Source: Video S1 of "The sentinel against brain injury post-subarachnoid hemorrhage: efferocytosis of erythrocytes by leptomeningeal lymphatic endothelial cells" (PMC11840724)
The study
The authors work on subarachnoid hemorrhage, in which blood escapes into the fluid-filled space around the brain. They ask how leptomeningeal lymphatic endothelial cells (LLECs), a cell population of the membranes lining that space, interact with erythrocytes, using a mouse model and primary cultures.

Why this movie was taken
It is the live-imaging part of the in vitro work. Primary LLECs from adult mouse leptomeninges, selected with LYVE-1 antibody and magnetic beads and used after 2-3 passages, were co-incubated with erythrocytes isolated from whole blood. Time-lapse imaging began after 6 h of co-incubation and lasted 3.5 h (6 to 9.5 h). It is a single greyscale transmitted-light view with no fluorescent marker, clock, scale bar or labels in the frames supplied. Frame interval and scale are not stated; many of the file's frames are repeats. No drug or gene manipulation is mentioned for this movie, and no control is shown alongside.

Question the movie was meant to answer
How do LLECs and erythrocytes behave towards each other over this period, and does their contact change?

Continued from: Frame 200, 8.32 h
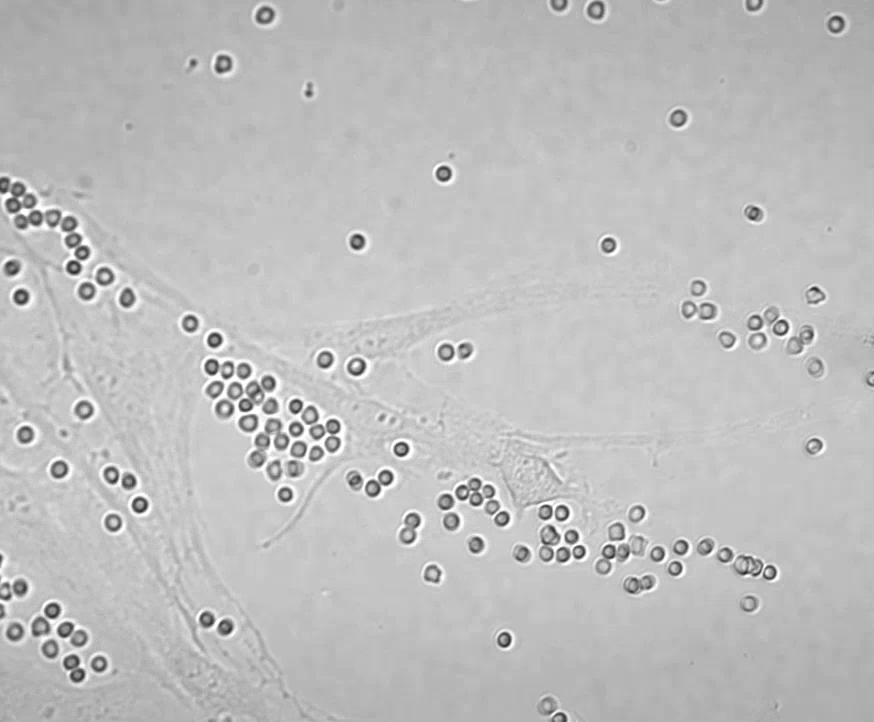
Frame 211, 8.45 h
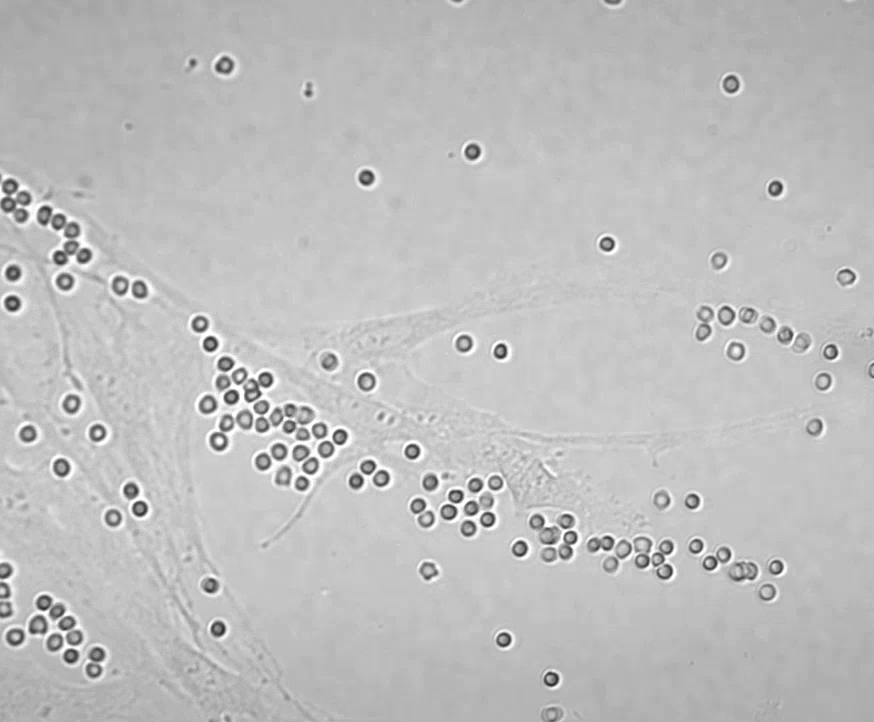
The lower daughter continues its late spreading. Through 8.45 h its polygonal body loses contrast, and the edge facing away from the branched LLEC blends into a thin granular apron, as expected when actin-driven protrusion and new adhesions thin a cell against the substrate. This further supports recovery from mitosis; the border with its sister is now too faint to judge abscission.

Erythrocyte contacts keep turning over beside it. The nearby group loosens around 8.40 h, then packs again with an adjoining pair, while the main cluster opens a gap along its outer side. Two red cells over the branched LLEC come closest at 8.40 h, one of them briefly tilted, and are about two diameters apart again by 8.42 h, so their meeting was transient. One erythrocyte over apparently bare substrate holds position until 8.37 h, then drifts at least three diameters, while another stays fixed. Weak retention is therefore reversible and not unique to LLECs. The branched LLEC's arms stay still, and no uptake is evident.

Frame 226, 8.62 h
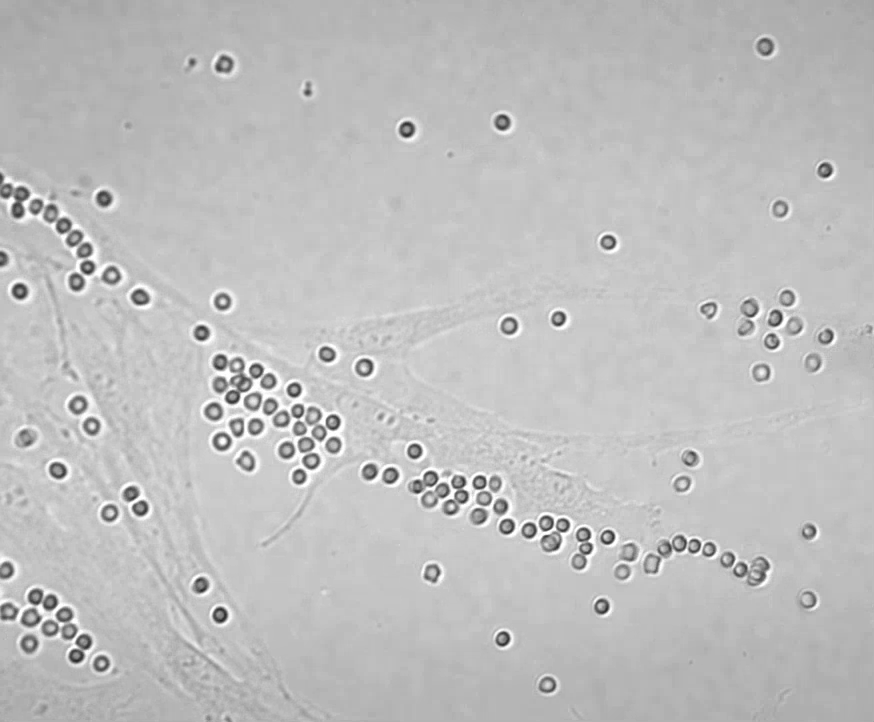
The lower daughter completes much of its flattening into a thin sheet. Its polygonal body, still outlined at 8.45 h, fades into granular cytoplasm by 8.62 h, while a ruffled margin reaches out from the apron away from the branched LLEC. Actin-driven protrusion with new adhesions probably spreads the cell's volume over a larger footprint. The daughters cannot now be told apart reliably, so abscission remains unresolved.

Erythrocytes pass from one group to the next beside these cells. One leaves a trio near the branched LLEC's slender process and travels about three and a half diameters to join the downstream group, while its two companions stay. The double-row chain below the daughters thins into a single file by 8.54 h, and a file also forms along the left-hand sheet's edge. Flow along cell borders with brief, weak retention would explain this. A crenated red cell and others on bare substrate stay fixed, so sticking again is not LLEC-specific. No uptake is evident.

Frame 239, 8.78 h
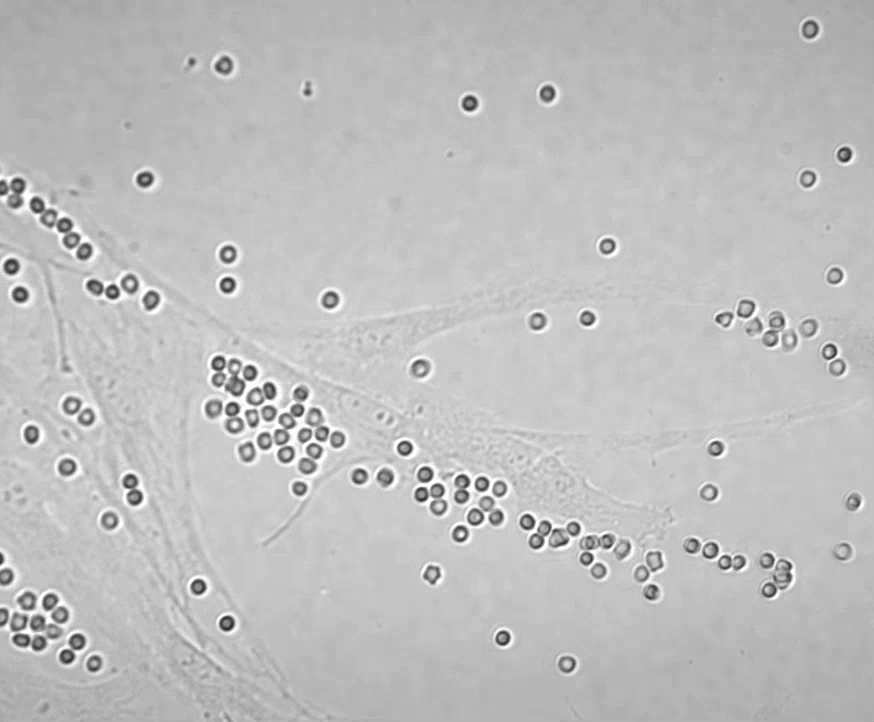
Erythrocytes keep leaving LLEC surfaces, so contact remains reversible more than two and a half hours into imaging. One red cell at the left-hand sheet's edge, just upstream of the main cluster, comes away between 8.67 and 8.71 h and moves about three diameters over open substrate to pair with another. Two that had sat over the branched LLEC separate: one crosses its upper arm onto bare substrate while the other slides along the cell, about three diameters each. Free red cells travel three to four diameters the same way, so flow probably drives these departures.

The main cluster instead closes its outer gap and packs tighter, whereas the chain beneath the daughters opens a break by 8.71 h, although no LLEC process visibly pulls on either. Aggregation between red cells could help hold such groups.

The lower daughter's far margin sharpens into a ragged, ruffled tip but gains little ground, so its spreading is slowing. Some red cells on bare substrate remain fixed, and no uptake is evident.

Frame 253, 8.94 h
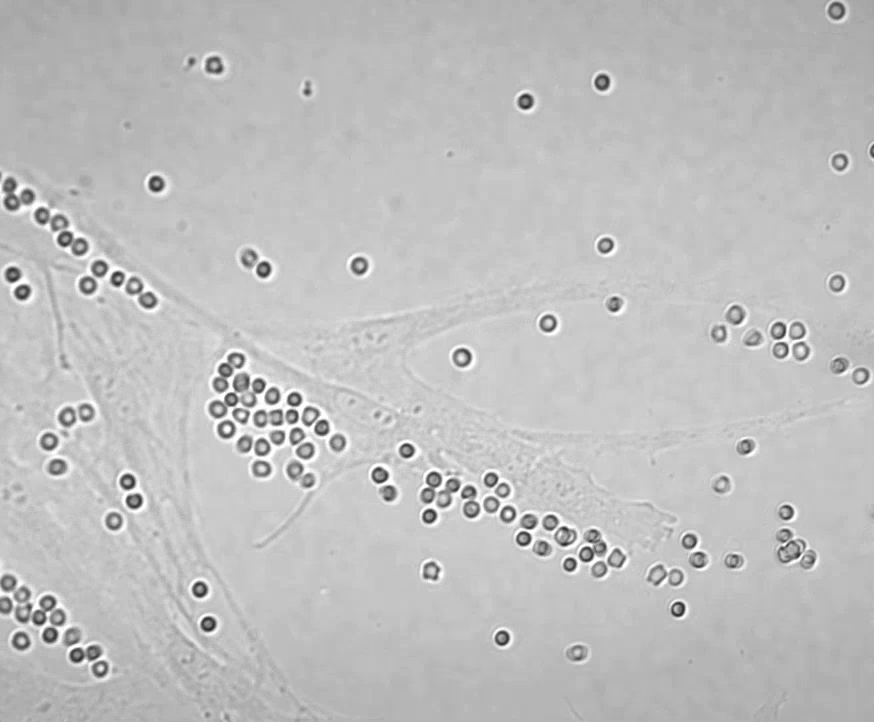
Erythrocytes keep passing along the LLEC border from one group to the next. On the left-hand sheet's edge, two drop toward the end of the upper file by 8.84 h, and one joins the group of four below by 8.88 h, making five. Flow along the edge with weak, short-lived adhesion would explain this.

The chain beneath the daughters closes the break it had opened. Farther downstream, a stack of overlapping red cells, already formed by 8.32 h, holds together as it turns and shifts, which suggests that red cells also hold one another. The main cluster persists and its trailing cell draws in, with no LLEC arm visibly gathering it. Free red cells drift about one to three diameters, while one on the branched LLEC stays put. The crenated cell and another on bare substrate also stay fixed, so retention is still not LLEC-specific.

The lower daughter's far margin becomes a broader, scalloped ruffle with little net advance, as if protrusion nearly balances retraction. No uptake is evident.

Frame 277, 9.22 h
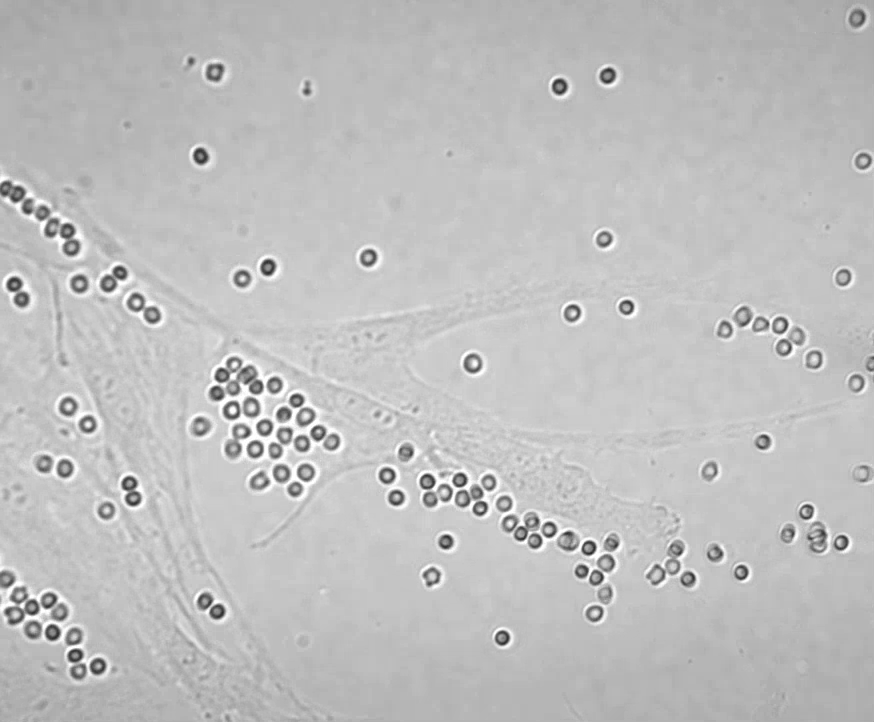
Red-cell traffic slows, so their groups now mostly rearrange in place. Most free erythrocytes over open substrate move less than one diameter, though one covers about three; the file supplies only five new images here, as before, so the slowing is real per image but its rate per hour is uncertain. Weakened passive flow would explain it. On the left-hand sheet's edge, the upper file tightens into a single line and the group of five separates slightly without losing a member. One cell peels from the main cluster's outer side by 9.08 h, then stays beside it.

That cluster stays in the pocket between the branched LLEC and the sheet, where shelter could retain cells without binding.

Beneath the daughters, one red cell leaves the chain while another drifts about two diameters to its far end. The overlapping clump downstream shifts as a unit, supporting adhesion between red cells. The daughters' margins keep ruffling, and a small ruffle already raised near the branched LLEC's body persists, probably actin-driven, with little net advance. No uptake is evident.

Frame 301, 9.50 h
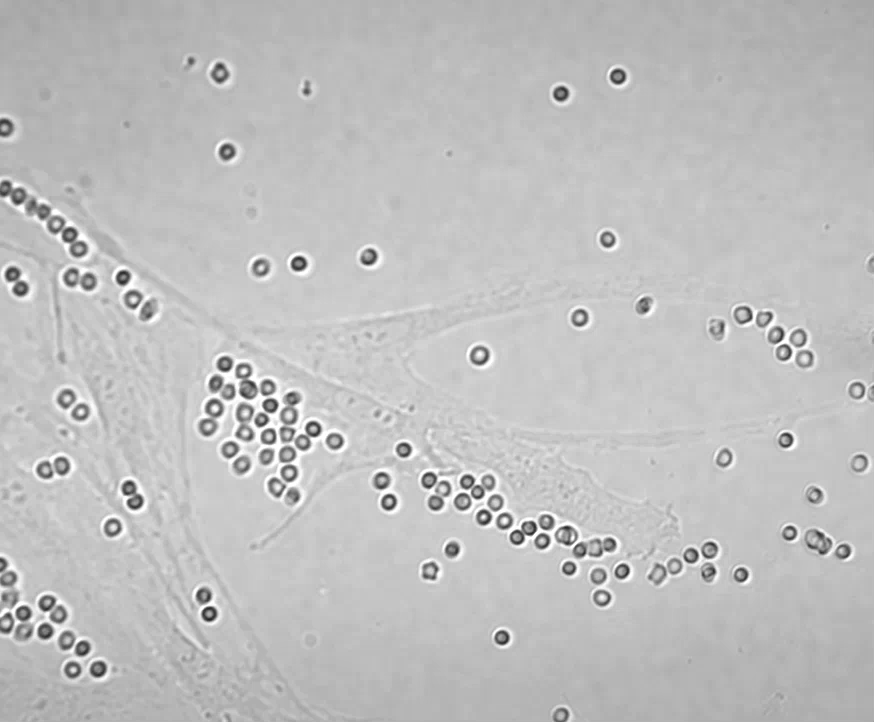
The red cells end the movie gathered beside the LLECs, mostly as separate, loosely held cells. By 9.31 h the cluster shifts toward the left-hand sheet, and the cell that had peeled off rejoins it. Some members look squared or tilted by 9.41 h, probably from crowding soft discs in the pocket. Two of the trailing cells pair near the branched LLEC's slender process, which does not move toward them.

Below the daughters, the chain's outward branch folds in and its cells line up along the LLEC border. Downstream, the overlapping clump turns as a unit, and in the chain the pair that tipped against the mother LLEC at 6.32 h is still stacked, so red-cell adhesion can outlast any visible hold by an LLEC. Free cells drift at most about one and a half diameters; stillness after 9.38 h reflects repeated frames.

The daughters' margins grow more pointed without clear advance. In this field, one LLEC divided and its daughters re-spread among erythrocytes, while most contacts stayed reversible. One red cell kept its seat in the recess of the branched LLEC's lower border throughout, still a whole disc. Weak adhesion, shelter and red-cell aggregation could each hold the groups; no uptake was evident, though transmitted light could miss it.

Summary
Motile, nucleated LLECs form an adherent landscape through which passive erythrocytes drift, collect and leave. At 6.00 h red cells are scattered over open substrate, in a row near the upper arm of the branched LLEC (probably two abutting cells), and packed in a pocket of bare substrate between it and the left-hand sheet. A compact LLEC pulls in its ruffled front, rounds by 6.72 h and divides at about 7.00–7.05 h, probably by actomyosin ring constriction. One daughter re-spreads from about 7.20 h. Its sister stays round until about 8.1 h, then flattens by 8.32 h, and by 8.62 h the two form a thin sheet, although abscission was never resolved. Meanwhile erythrocytes exchange between groups. The open area above empties from about 70 red cells to 10 and the upper-arm row falls by more than half, while the pocket changes little (about 22 to 28) and the lower LLEC border shows no clear gain. Flow probably washes free cells away; weak adhesion, shelter and red-cell aggregation could keep the rest. After about 9 h drift weakens. The file repeats images unevenly, so times and speeds are approximate.

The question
The movie answers partly. Erythrocytes become relatively concentrated beside some LLEC borders, as comparing 6.00, 7.98 and 9.50 h shows, but mainly because the others leave. Most individual contacts are reversible: red cells left LLEC edges or processes at about 7.95, 8.11 and 8.67–8.71 h. One exception stays seated in a rounded recess of the branched LLEC's lower border throughout, still a whole disc, which could be firm adhesion or shelter. The compact LLEC pushed red cells as it moved, but no process visibly captured one. The study's legend describes this film as showing engulfment; I saw no complete uptake, though transmitted light could miss it. Some red cells also held to bare substrate, and no cell-free or other-cell control is shown, so specific LLEC binding remains unproven.

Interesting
First, the sisters re-spread about an hour apart. The order is clear, the cause is not. The early one settled over the mother's beaded patch, so inherited adhesions may help; in other cells, retraction fibres carry such a memory of shape (PMC7614879). One division is little evidence; imaging many divisions with paxillin and F-actin reporters, with and without erythrocytes, would test this.

Second, by 9.50 h erythrocytes line the lower edge of the daughter sheet and fill the pocket but hardly sit on the daughters. The cells' relief may act as a barrier, or adhesion may concentrate at margins. I am fairly sure of the pattern, unsure of the cause. Tracking red cells or inert beads around LLECs under controlled flow, with confocal imaging of cell height, could separate these.

Third, one erythrocyte pair stayed stacked from the start to 9.50 h while an LLEC pushed past it and its neighbours changed, and a downstream stack turned as a unit. I am fairly sure that some red cells bind one another. In other work, plasma proteins such as fibrinogen stack red cells into rouleaux (PMC5554189). Washed cells with or without added plasma proteins, imaged without LLECs, would test whether aggregation alone makes such groups.

